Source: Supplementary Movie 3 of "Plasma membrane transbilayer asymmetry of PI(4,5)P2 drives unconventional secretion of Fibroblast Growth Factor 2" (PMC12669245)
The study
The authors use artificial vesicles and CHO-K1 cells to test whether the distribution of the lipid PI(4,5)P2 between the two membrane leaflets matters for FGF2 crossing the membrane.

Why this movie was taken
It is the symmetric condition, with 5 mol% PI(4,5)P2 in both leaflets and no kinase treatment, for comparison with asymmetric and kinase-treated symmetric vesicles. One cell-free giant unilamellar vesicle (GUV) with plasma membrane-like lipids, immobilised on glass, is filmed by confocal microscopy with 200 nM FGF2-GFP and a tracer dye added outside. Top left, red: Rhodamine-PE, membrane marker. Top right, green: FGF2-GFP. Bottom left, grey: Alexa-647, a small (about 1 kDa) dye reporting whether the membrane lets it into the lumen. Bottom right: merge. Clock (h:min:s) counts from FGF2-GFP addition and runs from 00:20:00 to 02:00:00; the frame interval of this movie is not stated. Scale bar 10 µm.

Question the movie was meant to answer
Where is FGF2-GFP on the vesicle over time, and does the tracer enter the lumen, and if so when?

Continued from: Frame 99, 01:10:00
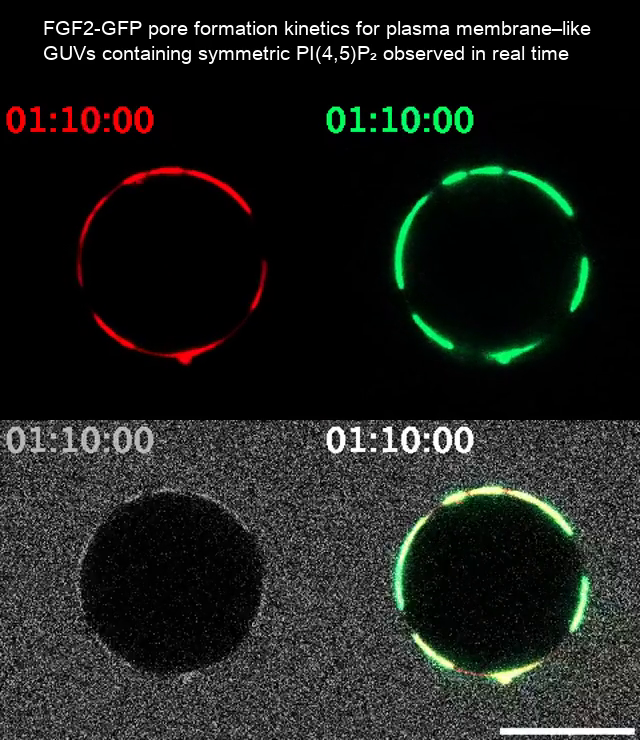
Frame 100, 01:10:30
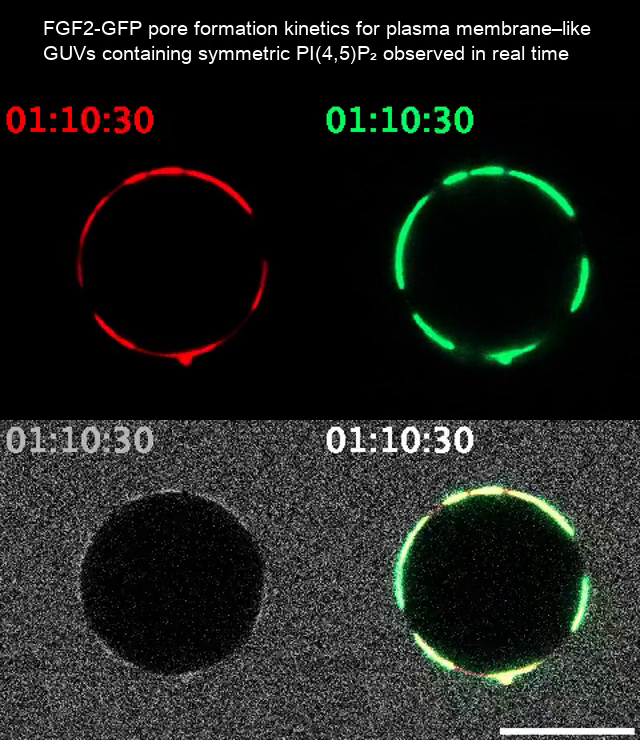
The vesicle is essentially unchanged over these 30 seconds and remains sealed. The FGF2-GFP domains keep their places and outlines, including the narrow seams at the crown and the FGF2-poor gaps on both flanks and at the bottom. Rhodamine-PE still spans the bottom gap thinly, so the membrane there is probably continuous but holds little bound FGF2. The bottom protrusion also persists with both signals.

When the section does not move, the domains do not move either, which fits a fixed pattern. It does not tell us whether FGF2 and lipid exchange within each domain.

Alexa-647 is still excluded and no distinct FGF2-GFP appears in the lumen, so there is no detectable pore opening.

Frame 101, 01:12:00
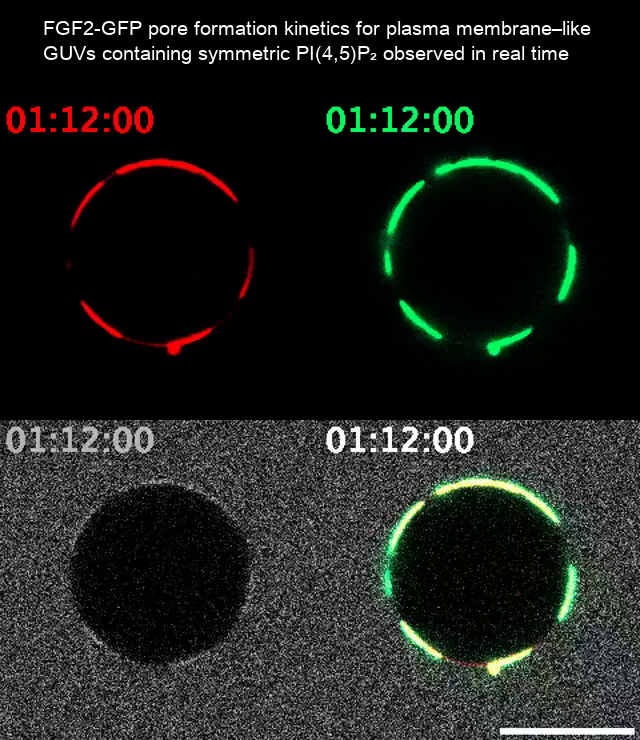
The vesicle stays sealed, and the new FGF2 pattern comes from a slightly different section through the same domains. The domains had not moved in the previous 30 seconds, yet over these 90 seconds the three crown pieces become one continuous FGF2-GFP and Rhodamine-PE arc and the left-flank domain divides. The vesicle jumps in the field and the section narrows by about 1%, so the stage and focus were probably reset. The resulting layout is nearly identical to that at 41-42 minutes. The crown pieces are therefore lobes of one domain, or neighbours, that join at this level of the sphere; they have not fused now.

The short lower piece on the left flank keeps FGF2-GFP but has almost no Rhodamine-PE. Because Rhodamine-PE is dim on both flanks even in FGF2-free vesicles, this does not show that FGF2 binds lipid the marker avoids. The knob looks compact again, as at 41 minutes.

Alexa-647 remains excluded and no distinct FGF2-GFP fills the lumen, so there is still no detectable pore opening at 72 minutes.

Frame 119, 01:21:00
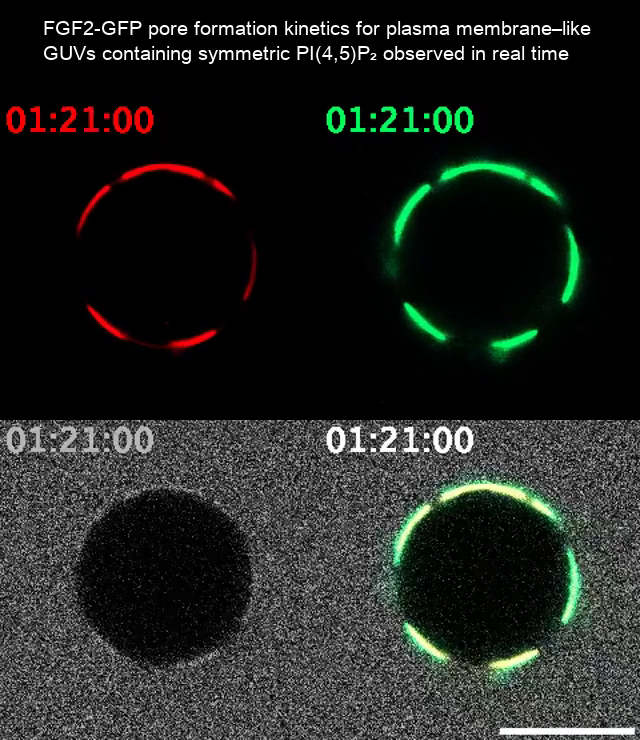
The vesicle remains sealed at 81 minutes, and the change in its FGF2 pattern is another slow focus drift over fixed domains. The short lower domain on the left flank shrinks to a spot by about 75 to 76 minutes, then becomes FGF2-GFP haze just outside the rim. The bottom knob follows, blurring outward after about 78 minutes, while the section narrows by about 2%. The crown arc thins on its right side and then divides there between about 78 and 80 minutes.

All of this repeats the run from 41 to 46 minutes in the same order, and the layout reached is practically identical to that at 46 minutes. Neither unbinding, loss of the knob nor domain splitting is needed. The domains' outlines have therefore persisted for at least 35 minutes, much longer than the dye would need to equilibrate through even a few open pores.

The right-flank domain shows strong FGF2-GFP with only weak Rhodamine-PE, but dye orientation and bleaching both dim that marker there, so it says little about lipid sorting.

Alexa-647 is still excluded and no distinct FGF2-GFP fills the lumen, so there is no detectable pore opening.

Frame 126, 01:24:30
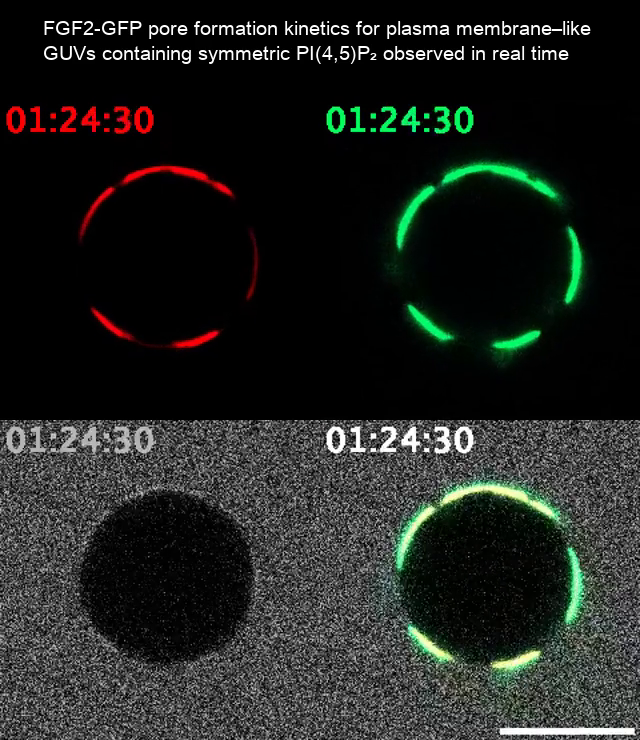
The vesicle remains sealed at 84.5 minutes, and its FGF2-bearing domains change only slightly. The seam on the right of the crown gradually closes to a notch in both FGF2-GFP and Rhodamine-PE, and the gap between the crown and the upper-left domain also narrows a little. The section narrows by nearly 1%, and the FGF2-GFP haze outside the left flank and below the bottom domain continues to fade. The layout now matches that at about 48 minutes, when the same seam closed in the same way, so a tilted boundary is passing through the section again and fusion is not shown.

The right-flank domain still binds FGF2 strongly with weak Rhodamine-PE. The flanks are where this marker is dimmest even without FGF2, so the mismatch is not good evidence for lipid sorting.

Alexa-647 remains excluded and no distinct FGF2-GFP fills the lumen. Dense, long-lived FGF2 binding to this symmetric membrane has therefore still produced no detectable pore opening.

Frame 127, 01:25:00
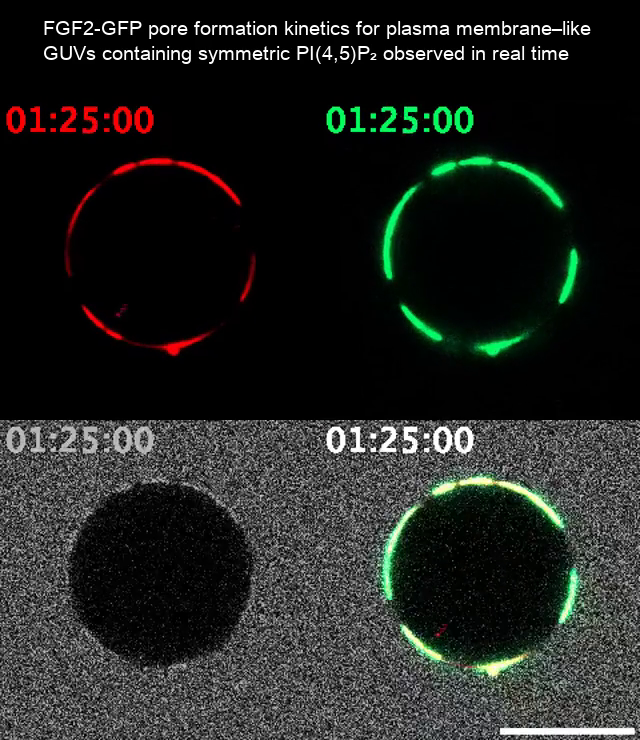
The vesicle remains sealed at 85 minutes, and its sudden new FGF2 pattern comes from another refocus onto a wider part of the sphere. The section widens by about 4%, back to roughly 14 µm, within 30 seconds and shifts in the field, much as at 35 and 53 minutes. The layout is the one last seen at 70 minutes, and at 37 minutes before that, patch for patch, with three FGF2 pieces at the crown.

The bottom knob reappears sharply with both Rhodamine-PE and FGF2-GFP where there was only haze below the domain, and a long FGF2 domain again occupies the left flank. These structures had left the focal plane rather than dissolving or losing FGF2. The vesicle's full width has also not changed measurably since 35 minutes, so it has neither swollen nor deflated. Rhodamine-PE is dimmer than in the earlier matching sections, probably from bleaching.

A faint Rhodamine-PE speck inside the lumen lacks visible FGF2-GFP and is probably a lipid fragment, so it is not evidence of FGF2 translocation. Alexa-647 is still excluded, so there is no detectable pore opening.

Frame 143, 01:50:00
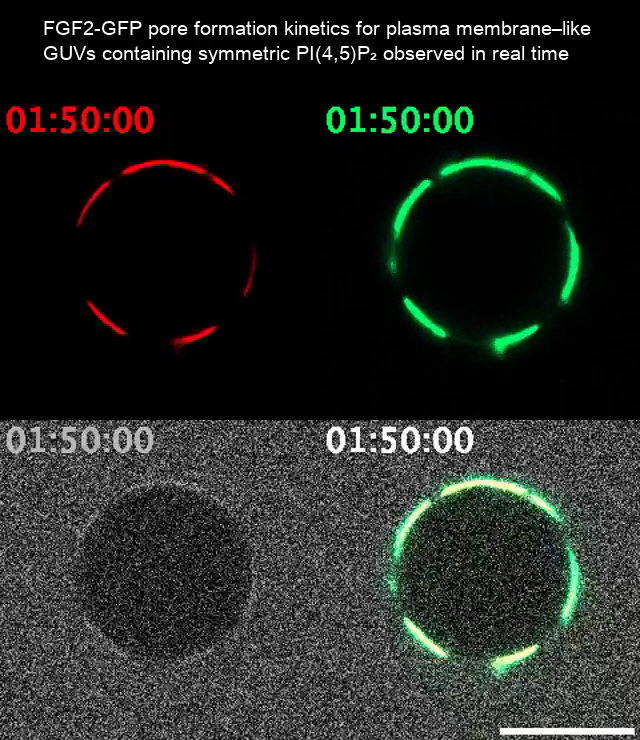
The membrane has now let Alexa-647 into the lumen, the first clear permeability in this movie. The lumen was still fully dark at 91.5 and at 100 minutes. By 105 minutes it has brightened slightly, to about a fifth of the outside signal against a steady background below a tenth, and by 110 minutes to about half. The leak therefore began between 100 and 105 minutes and is under way, not complete. Focus has drifted again, but sections at the same level at about 45 and 78 minutes had dark lumens, so out-of-focus dye cannot explain this.

The vesicle stays round, and FGF2-GFP at 110 minutes has almost the layout it had in those earlier matching sections. The membrane thus became leaky without rupture and without a visible change in where FGF2 sits. A few nanometre-sized or intermittent pores, perhaps from rare FGF2 oligomers, could fill the lumen over minutes like this. The pores themselves are unresolved, and a nonspecific defect cannot be excluded here.

No FGF2-GFP has accumulated in the lumen, as expected: in related vesicles without luminal heparin, pores form but FGF2 rarely builds up inside [PMC5601999]. Symmetric PI(4,5)P2 therefore supports strong binding, but permeability comes only after about 100 minutes.

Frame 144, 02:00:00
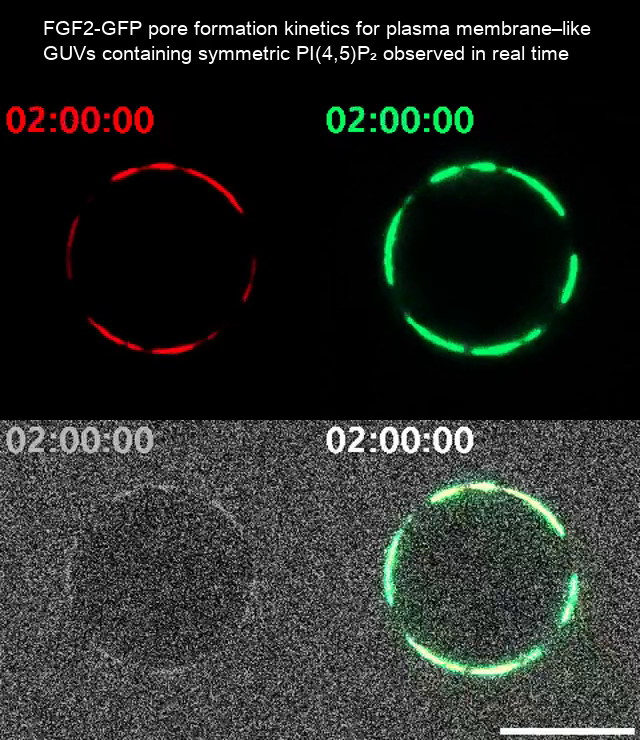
The membrane is still leaking at two hours: Alexa-647 has risen further, from about half to nearly four fifths of the outside signal. The filling slows roughly as expected when the inside approaches the outside, with a time constant of about 9 to 14 minutes since 105 minutes, if the display is near linear. Permeability was therefore roughly sustained rather than a single brief leak that resealed. A few small FGF2-dependent pores fit this pace, though this movie alone cannot exclude a nonspecific defect.

The section widens by about 2% and the layout changes, with the bottom knob missing, but it is nearly the same layout as at 62-63 minutes, on the side of the equator without the knob. The FGF2 domains have thus kept their pattern through dye entry, and the vesicle is round, so it has not burst.

The GFP-dark lumen does not show that FGF2 stayed out: the solution outside looks equally dark, and protein that crossed could bind inner-leaflet PI(4,5)P2 and merge with the rim. Symmetric PI(4,5)P2 thus supports early binding, but dye entry is late and incomplete.

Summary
FGF2-GFP binds this cell-free vesicle from outside, where PI(4,5)P2 is its expected docking lipid. It is already concentrated in micrometre-sized patches over about 70% of the rim at 20 minutes. In other work, bound FGF2 oligomerises and is thought to form lipid-lined pores [PMC10945597]; Alexa-647 entry would report such openings.

The membrane then stays closed for at least 80 minutes more despite dense binding. Patches appear to join, divide and bend, but the same layouts return almost exactly whenever the section returns to the same level: 24, 44.5 and 77.5 minutes match, as do 35 and 67, 70 and 85, and 63 and 120. The domains are therefore essentially fixed, and focus drift with resets, clearest at 35, 53, 72 and 85 minutes, explains their apparent rearrangement. One real change is a small knob with lipid marker and FGF2, absent at 20-27 minutes and lasting from 35 to at least 110.

The lumen is dark at 100 minutes, has about 0.2 of the outside signal at 105, half at 110 and 0.8 at 120. The vesicle stays round with the same FGF2 pattern, so it leaks gradually without bursting. Small FGF2-dependent pores probably explain this, but none are resolved.

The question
The movie answers most of it clearly. FGF2-GFP lies in patches at the membrane from the first frame to the last. The tracer does enter, but late: frames to 100 minutes show exclusion, and those at 105, 110 and 120 minutes show increasing, incomplete filling. Entry therefore began between 100 and 105 minutes, within the sensitivity of this dye signal.

The movie does not show whether FGF2 crossed, because both leaflets merge in one rim signal. Nor does it alone prove that FGF2 caused the leak or that symmetry delayed it. In the study's companion movies the asymmetric vesicle fills at about 40 minutes and the kinase-treated symmetric one at about 87, which fits a delay, but each is one vesicle. In related work, fewer than 2% of vesicles without PI(4,5)P2 became permeable [PMC5601999], which supports an FGF2-dependent leak.

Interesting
1. The patches keep their shapes and places for 100 minutes, through dye entry. I am confident of this, but not of the mechanism: they may be gel-like, FGF2-crosslinked or pinned. FGF2-free vesicles in the study have smooth Rhodamine-PE rims, so FGF2 probably helps build the patches. Photobleaching recovery of FGF2-GFP and lipid, with three-dimensional stacks and matched FGF2-free controls, would test this.

2. Dye enters more than an hour after dense binding, with no visible change in patch layout, and fills slowly, over about 10 minutes rather than the minute or less in both companion vesicles. A rare step after recruitment, such as oligomer maturation, may limit opening, and few pores may open here. Patch brightness is near the top of the display range, so rising FGF2 density could be hidden; elsewhere, pore-bearing vesicles carried about four times more FGF2 [PMC5601999]. Confidence is moderate. Unsaturated imaging, single-molecule brightness measurements and oligomerisation-defective FGF2 would test it.

3. Rhodamine-PE is weak on both flanks where FGF2-GFP is strong. The same top-and-bottom brightening occurs in the study's FGF2-free vesicles, so orientation-dependent excitation is the likely cause, with bleaching adding to it, rather than lipid sorting. Rotating the excitation polarisation would confirm this, and a labelled PI(4,5)P2 would show where FGF2's own lipid goes.

